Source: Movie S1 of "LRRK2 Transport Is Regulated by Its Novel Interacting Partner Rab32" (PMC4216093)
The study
The authors use binding assays, fluorescence microscopy and cell fractionation in cultured cells to ask whether LRRK2 and Rab32, a GTPase known from membrane traffic in pigment cells, are connected, and where each protein is found in the cell.

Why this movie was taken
It is the live-cell view of the two proteins expressed together. Mouse NIH3T3 fibroblasts were co-transfected with wild-type Rab32 fused to DsRed-Monomer (red) and LRRK2 fused to GFP (green), and imaged 48 h later on a Zeiss LSM5 live microscope, both channels simultaneously, one image every second. There are three unlabelled panels: two greyscale single channels and a colour merge. Judging by the merge colours, left is LRRK2-GFP and middle is DsRed-Rab32. No clock is printed; the file has 20 frames, and its playback speed relative to real time is not stated. Scale bar 20 µm.

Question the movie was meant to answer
Where in the living cell are the Rab32 and LRRK2 signals, to what extent do they overlap or differ, and how do they behave over time?

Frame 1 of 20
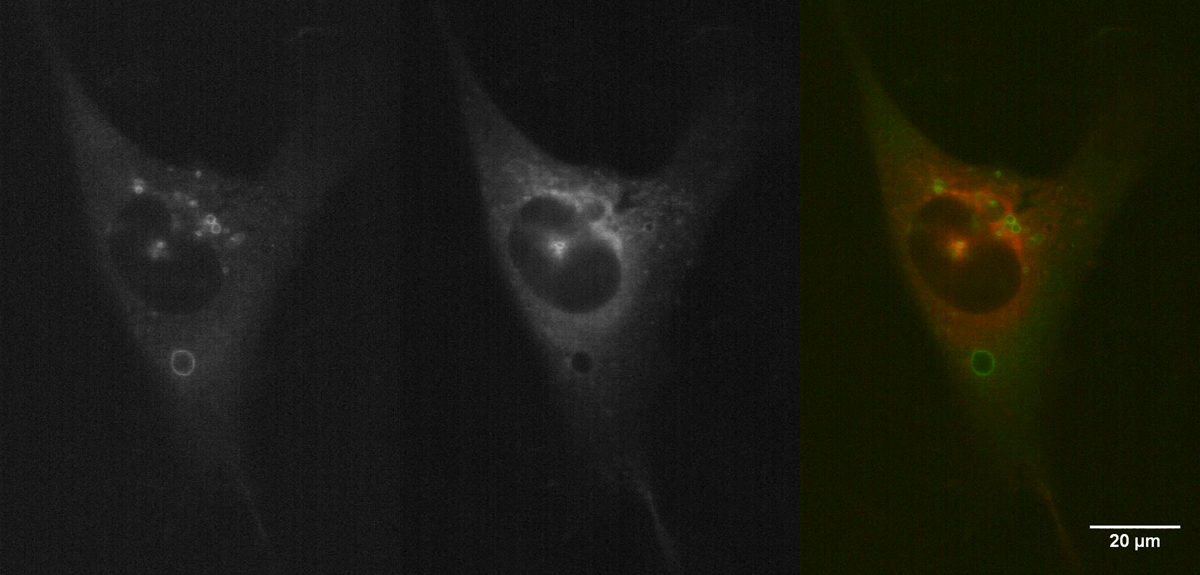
This NIH3T3 fibroblast expresses two proteins that shuttle between cytosol and membranes. Rab32 is a small GTPase that in other work anchors to membranes by a lipid tail when GTP-bound, recruits effectors, and helps deliver cargo to melanosomes and related lysosome-like organelles. LRRK2 is a large kinase with its own GTPase domain, mostly cytosolic but able to dock on vesicle membranes. The experiment asks whether the two share compartments and move together, keeping in mind that both are overexpressed.

At the start, the cell is spread, with long processes and a deeply notched nucleus from which both proteins are largely excluded. LRRK2 fills the cytoplasm diffusely and also coats discrete vesicles: small rings beside the nucleus and one vacuole about 5 µm wide, whose hollow centre places LRRK2 on its surface. Rab32 is concentrated in a perinuclear, partly reticular haze, and leaves that vacuole as a dark hole with no clear rim, so the two proteins do not simply mark the same membranes. They coincide best in a bright cluster within the nuclear notch, probably the pericentrosomal region where recycling and late endosomal membranes gather. Overlap there shows proximity, not binding, and crowded membranes could blur together at this resolution.

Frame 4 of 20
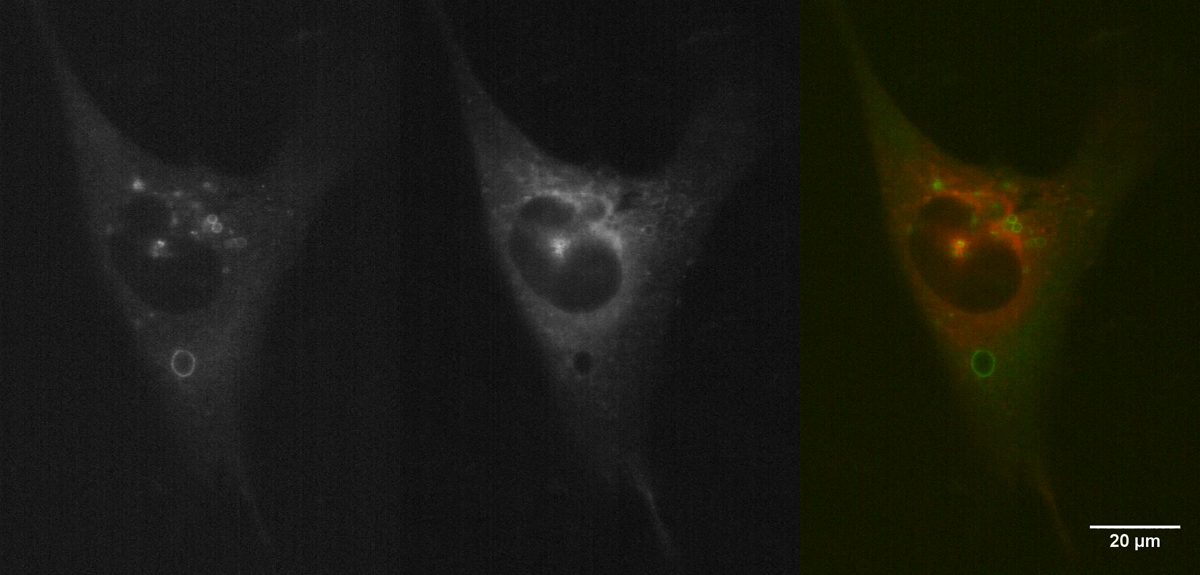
Over these few frames, about three seconds if each is one acquisition, the cell's membrane system splits into anchored and mobile parts. The LRRK2-coated vacuole, the paired rings beside the nucleus and the shared cluster in the nuclear notch stay in place. LRRK2 persists on the vacuole's surface, while Rab32 still shows no distinct rim there, so their difference on this membrane is not a momentary fluctuation.

One small LRRK2-coated vesicle travels inward from the concave cell edge, about 3 µm in three steps, dimming at the last. No Rab32 spot travels with it, so LRRK2 can ride a moving membrane without obvious Rab32. Its steady path at roughly 1 µm per second suggests motor-driven transport, perhaps of a newly internalised vesicle. Toward the broad process, a second LRRK2 punctum shifts outward by nearly 2 µm with Rab32 signal close by, which may be the opposite case, a shared carrier. Other small puncta come and go, and could be leaving the focal plane. The notch cluster changes its fine outline in both channels without dispersing. No recruitment or fusion is evident.

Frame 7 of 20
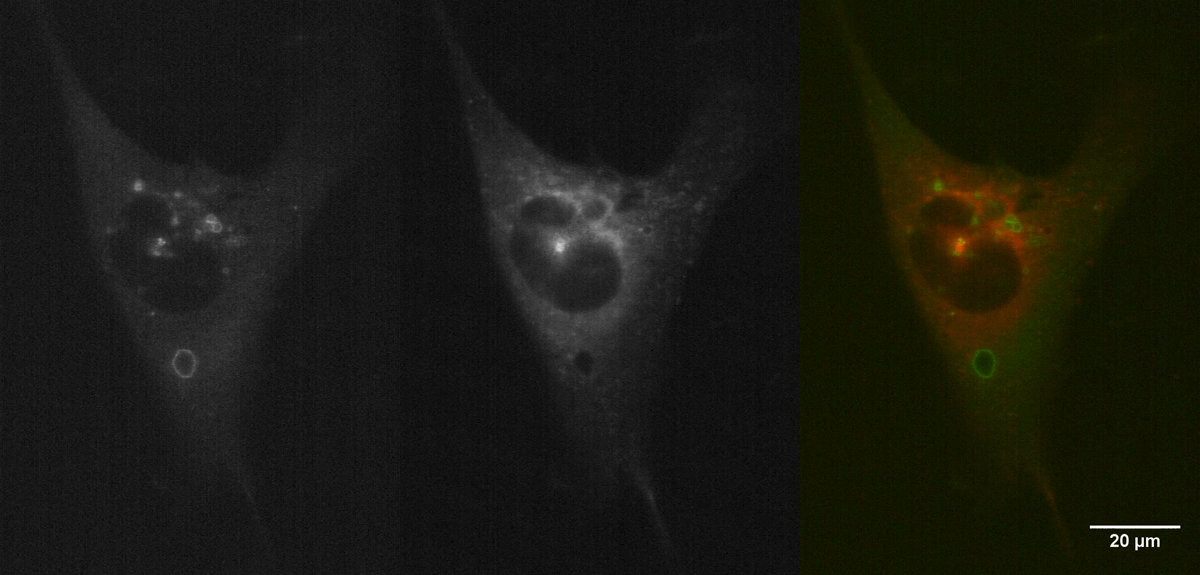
The fibroblast keeps the same overall arrangement while individual membranes move and change shape. The clearest movement is near the base of the broad process, where an LRRK2 punctum and a larger Rab32 patch shift outward together by almost 2 µm and stay about 1 µm apart or less. Moving in step makes one shared or tethered carrier more likely than two unrelated membranes.

The large LRRK2-coated vacuole elongates to about 1.25 times as long as wide and becomes slightly angular, and the hole it leaves in Rab32 changes with it. A flexible membrane pressed or pulled by moving cytoplasm and cytoskeleton could do this. LRRK2 stays around the whole outline, so this membrane deforms without shedding its coat.

Rab32 also outlines a small vesicle of its own: a ring about 2 µm wide beside the nucleus, there from the start, with no matching LRRK2 ring. Each protein can therefore mark vesicles that the other does not obviously mark. In the notch, Rab32's lobed cluster draws into a more compact bright spot, probably as membranes rearrange or move through focus rather than by new recruitment.

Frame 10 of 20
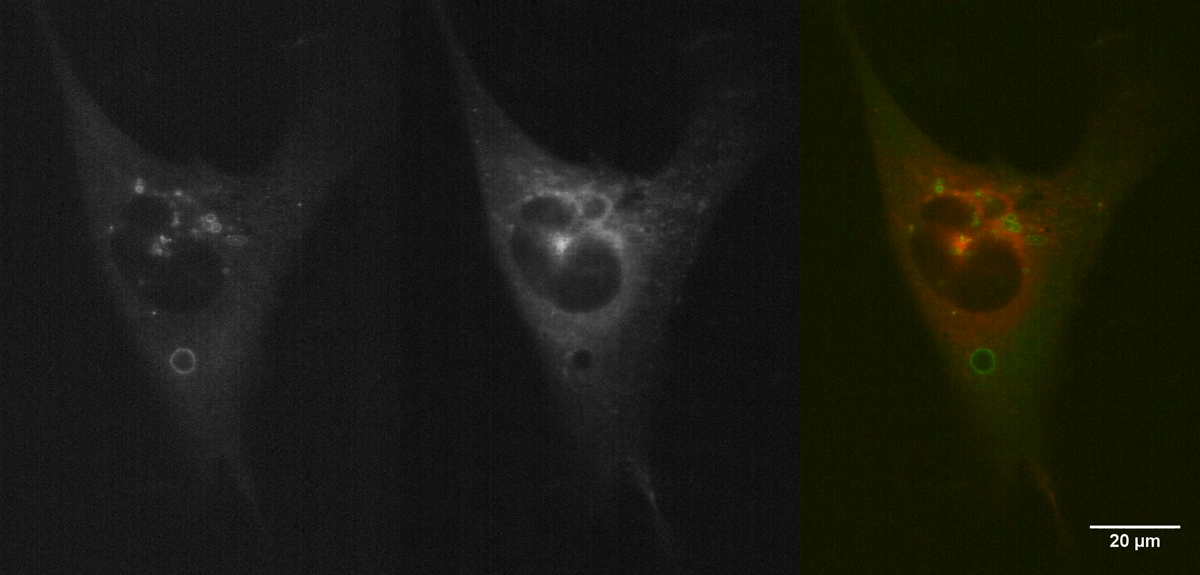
The large vacuole rounds up again, showing that its membrane recovers its shape as well as deforming. It is most angular at first, then becomes nearly circular over the next two frames, and the hole it leaves in Rab32 follows. Membrane tension and internal fluid pressure probably restore the sphere once local pushing or pulling eases. LRRK2 stays around the rim throughout and Rab32 gathers no distinct one, so LRRK2's presence there does not depend on the distorted shape.

Near the base of the broad process, the spot carrying both proteins moves outward by about another micrometre. Since LRRK2 first appeared there it has gone some 4 µm in eight frames, with Rab32 alongside, which favours transport on one shared or tethered carrier. A second spot with both signals appears in the lower cytoplasm and changes place little. Shared membranes are therefore not confined to the notch.

There, Rab32's compact spot spreads back into a lobed cluster, which weakens any reading of the earlier compaction as progressive. Beside the nucleus, LRRK2 borders an elongated compartment about 5 µm long with a punctum inside, while Rab32 shows it as a dark interior with a faint edge.

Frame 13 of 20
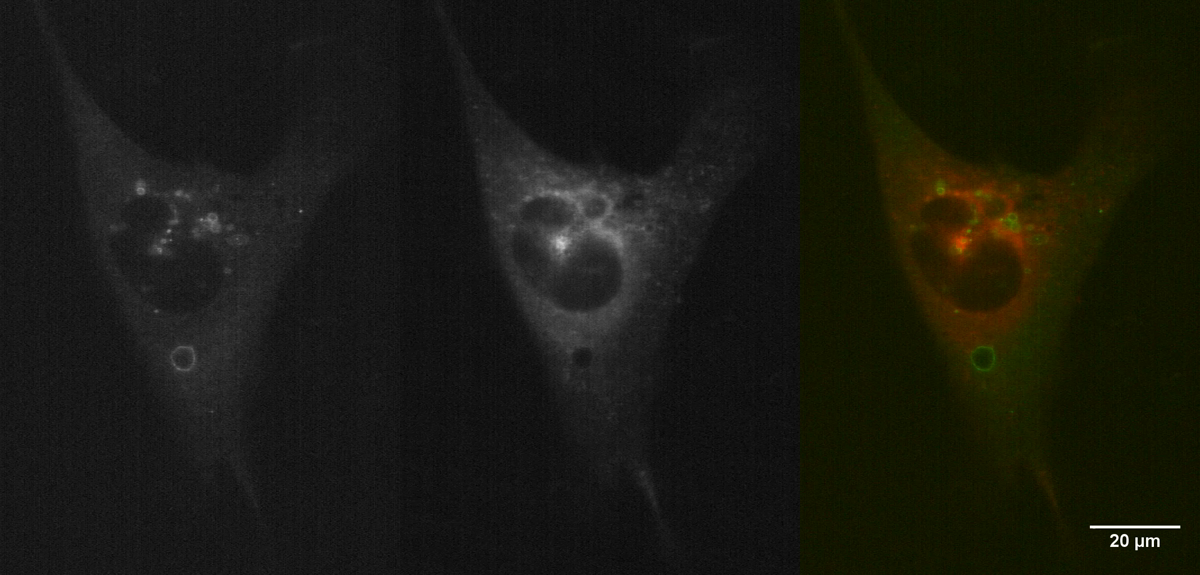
LRRK2-bearing membranes in the nuclear notch partly separate while the Rab32-rich core stays put. The brightest LRRK2 punctum leaves the lumpy cluster and moves about 2 µm out of the notch over three frames, so that the cluster becomes a short chain of puncta. Rab32 remains brightest at the base and gathers no spot around the departing punctum. Their overlap in the notch therefore probably comes from distinct membranes crowded together as well as shared ones. A vesicle leaving a cluster or a tubule breaking up could each produce this; I see no clear fission event.

Beside the nucleus, the elongated LRRK2-bordered compartment varies slightly in length, still with its inner punctum. The lower of the paired LRRK2 rings loses its clean outline, and a new bright LRRK2 punctum appears beside the pair. Near the base of the broad process, the spot with both signals stops advancing. LRRK2 there dims and brightens again, finally nearly 2 µm from the centre of the Rab32 patch, so the two may sit on loosely linked rather than single membranes. The large vacuole stays nearly round and keeps its LRRK2 coat without a Rab32 rim.

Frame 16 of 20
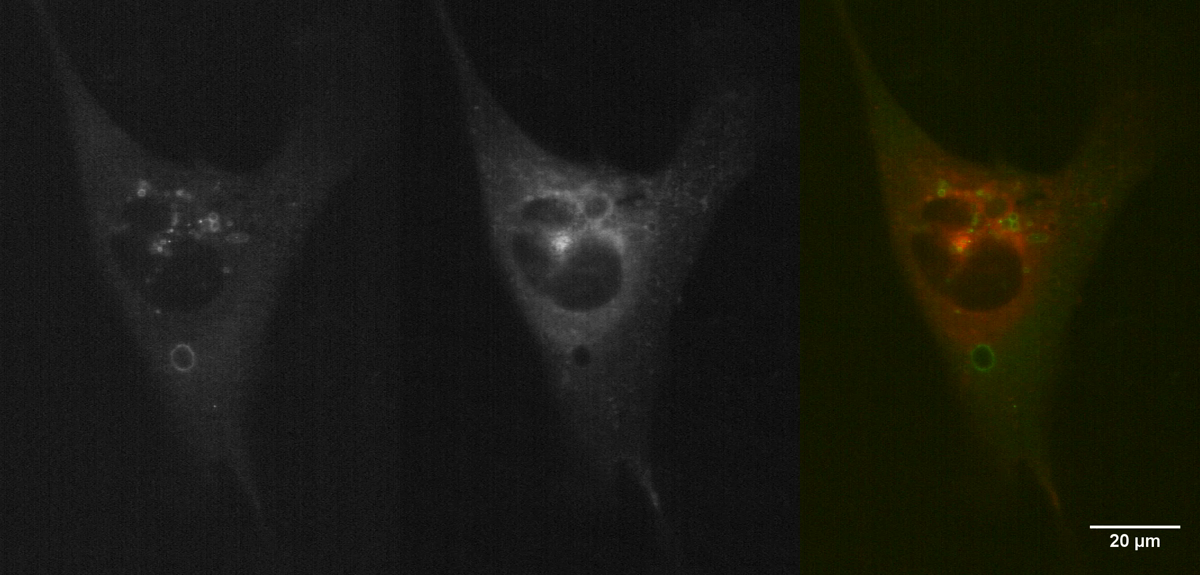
The fibroblast's perinuclear membranes hold their arrangement, so the separation of signals in the nuclear notch looks like organisation rather than a momentary scatter. LRRK2 still marks several puncta trailing from the notch, while Rab32's core stays centred there but spreads by roughly a third in area, another of its shape changes. Probably these are neighbouring membranes, some shared, held near the microtubule-organising centre.

Rab32's small ring beside the nucleus also persists, close to the LRRK2-bordered compartment, which stays about 5 µm long. The lower of the paired LRRK2 rings is now an irregular outline; tilting, collapse or overlap with neighbours could each explain it, and I see no fusion. The large vacuole becomes slightly oval, still coated by LRRK2 and without a distinct Rab32 rim.

The periphery is less stable. Near the base of the broad process, LRRK2 first lies within half a micrometre of the Rab32 patch again, then dims and lies some 2.5 µm to its inner side, so the pairing seen earlier is loose or broken at this moment. In the lower cytoplasm, an LRRK2 punctum remains bright and nearly still beside changing Rab32 strands.

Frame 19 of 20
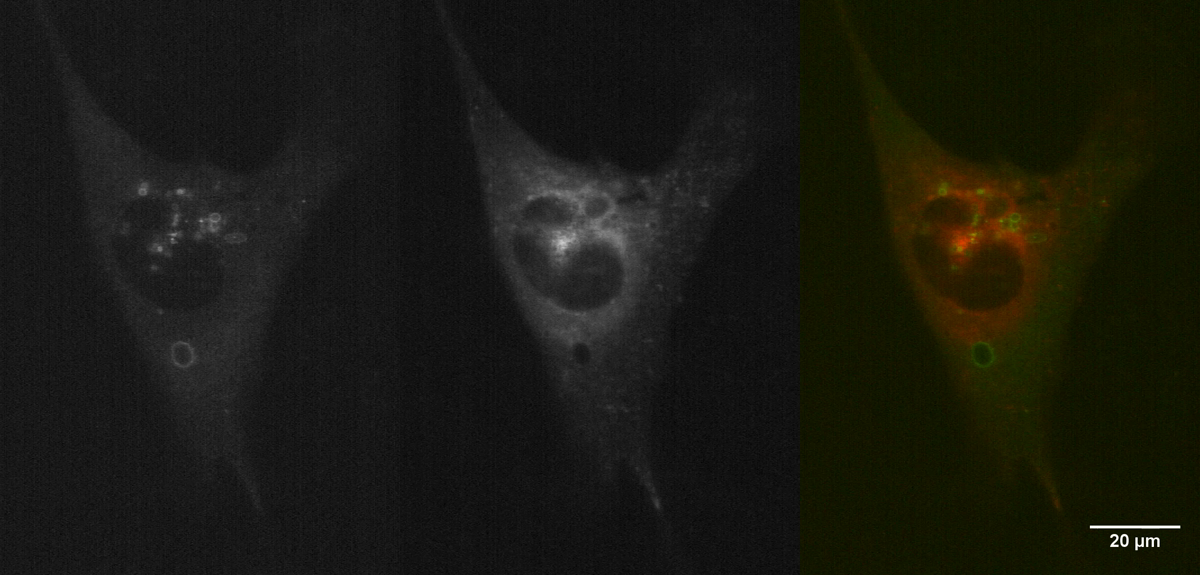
LRRK2-bearing membranes now show what may be short inward transport. A faint LRRK2 punctum in the nuclear cleft lies about 3 µm nearer the notch by the end of the interval, with over 2 µm of the shift in one frame and slower progress after. If it is one vesicle, a fast step then slowing suits dynein-driven movement toward a pericentrosomal centre; its brightening could mean more LRRK2 or simply better focus. Rab32's core in the notch draws in again, which supports reversible rearrangement.

Near the base of the broad process, LRRK2 is back beside the Rab32 patch and the pair stays nearly still for three frames. Their reunion after repeated partings favours a shared or tethered membrane over chance crossing. In the lower cytoplasm, a bright LRRK2 punctum holds its place for two frames, then a dimmer one lies over 2 µm away, exactly where a Rab32 spot has appeared; if it is the same vesicle, both moved together.

A small LRRK2 vesicle at the nuclear border fades out. The oval vacuole remains LRRK2-coated without a distinct Rab32 rim, but its coat has dimmed more than the LRRK2 in the cytosol around it. Bleaching, a focus change or some LRRK2 release could explain that.

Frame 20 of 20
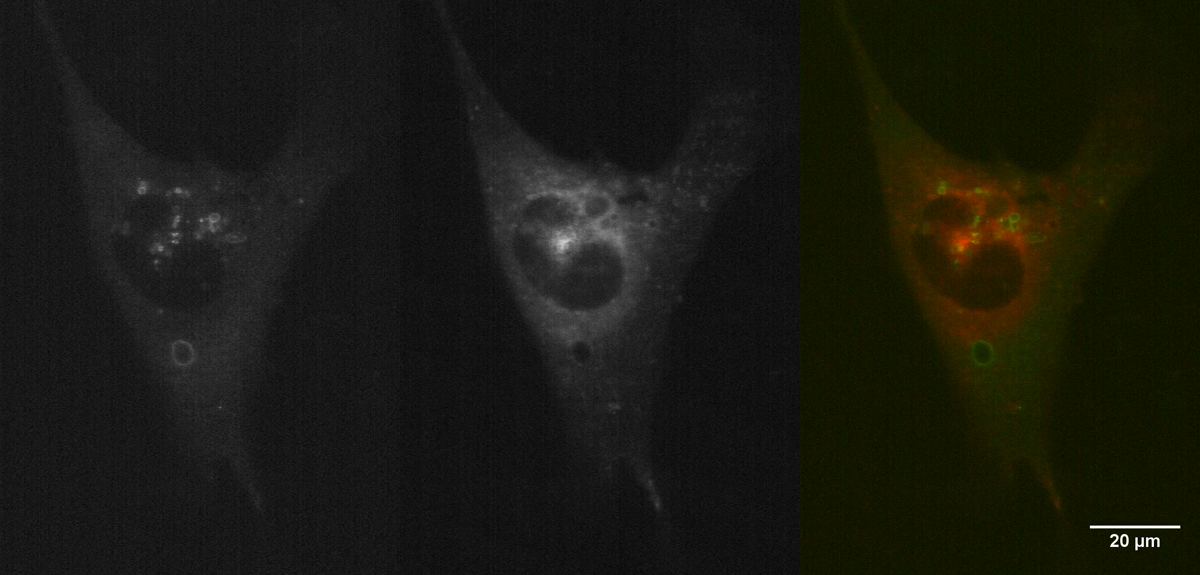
Rab32-bearing membrane in the lower cytoplasm changes shape within this last step: a broken strand with two spots nearly 4 µm apart becomes one compact bright patch under 3 µm long. The LRRK2 punctum that lay on the outer spot shifts the same way, by about 1.6 µm, and brightens. A tubule drawing in with LRRK2 attached would explain both, but a strand tilting through focus could too, and because LRRK2 was already there this is not recruitment. In the nuclear cleft, the inward-moving LRRK2 punctum comes another 1.5 µm closer to the notch and brightens, which strengthens the case for directed transport. The large vacuole stays oval, its LRRK2 coat dimmer but complete and still without a distinct Rab32 rim. The spot with both signals near the broad process stays put.

Over the movie, the two proteins share a perinuclear neighbourhood and at least one small peripheral carrier that moves with both, yet each also marks membranes the other does not obviously coat. Their overlap is partial, and binding is not established here.

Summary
This NIH3T3 fibroblast distributes LRRK2 and Rab32 between cytoplasm and membranes. LRRK2 is diffuse but also coats vesicles, while Rab32 forms a perinuclear haze with a bright core in the nuclear notch, plus peripheral puncta. Times assume one acquisition per frame, so about 19 s in all.

From the start, LRRK2 surrounds a vacuole about 5 µm wide that lacks a distinct Rab32 rim. The vacuole elongates and turns angular by frames 7 to 8 (6 to 7 s), is round by frame 10 (9 s), and is oval again from frame 15 (14 s) to the end. Its coat stays complete but dims by about a third after frame 12, possibly through bleaching or focus. In the notch, Rab32's core compacts and spreads reversibly, while an LRRK2 punctum moves about 2 µm out of the shared cluster by frame 13 (12 s), leaving a chain that persists. Small carriers move faster: an LRRK2 vesicle runs inward about 3 µm from the concave edge (frames 1 to 4), and a spot carrying both proteins moves outward about 4 µm toward the broad process (frames 2 to 10). The system is therefore a stable layout of membranes whose smaller members are mobile. I saw no clear fusion, fission or recruitment.

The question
The movie answers partly. Both proteins are mainly outside the nucleus and overlap best in the nuclear notch (frames 1 to 20). Near the base of the broad process, LRRK2 and a Rab32 patch travel outward together (frames 2 to 10), then stay in the same small area to the end, parting clearly only in frames 13 and 16. A lower spot also carries both in several frames (8 to 11 and 15 to 20). The overlap is incomplete: LRRK2 alone clearly outlines the large vacuole in every frame and rides the inward vesicle of frames 1 to 4, Rab32 outlines a small perinuclear ring without a matching LRRK2 ring (frames 1 to 20), and LRRK2's chain extends beyond Rab32's core (frames 13 to 20). The movie thus shows co-movement of one small carrier, probably by microtubule motors, but cannot show binding or dependence of one protein on the other, and it covers one overexpressing cell. Rab32's haze could hide a weak rim.

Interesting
1. The LRRK2-coated vacuole ends about 1.7 µm nearer the nucleus, almost all of it after frame 8, when it rounds up. It might be a macropinosome or a swollen lysosome; in other cells LRRK2 is recruited to stressed lysosomes (PMC10791558). I am confident of the coat and the shift, but not of its identity. Dextran uptake, LAMP1 or Rab5/Rab7 labelling, and an LRRK2 kinase inhibitor would test identity and whether the coat depends on kinase activity.

2. LRRK2 vesicles line up within the nuclear cleft beside Rab32's core, and one approaches it by over 4 µm between frames 16 and 20. The cleft could hold the centrosome and its microtubules. This is plausible but untested; gamma-tubulin and microtubule labelling, 3D stacks and nocodazole would test it.

3. Rab32 increases in the inner part of the thin lower process while its outer part falls gradually to about half. LRRK2 shows a weaker, noisier change in the same direction. The process may be retracting and gathering cytoplasm and membrane, or leaving focus. My confidence is low. Z-stacks with a plasma-membrane marker and a cytosolic DsRed control would separate these.

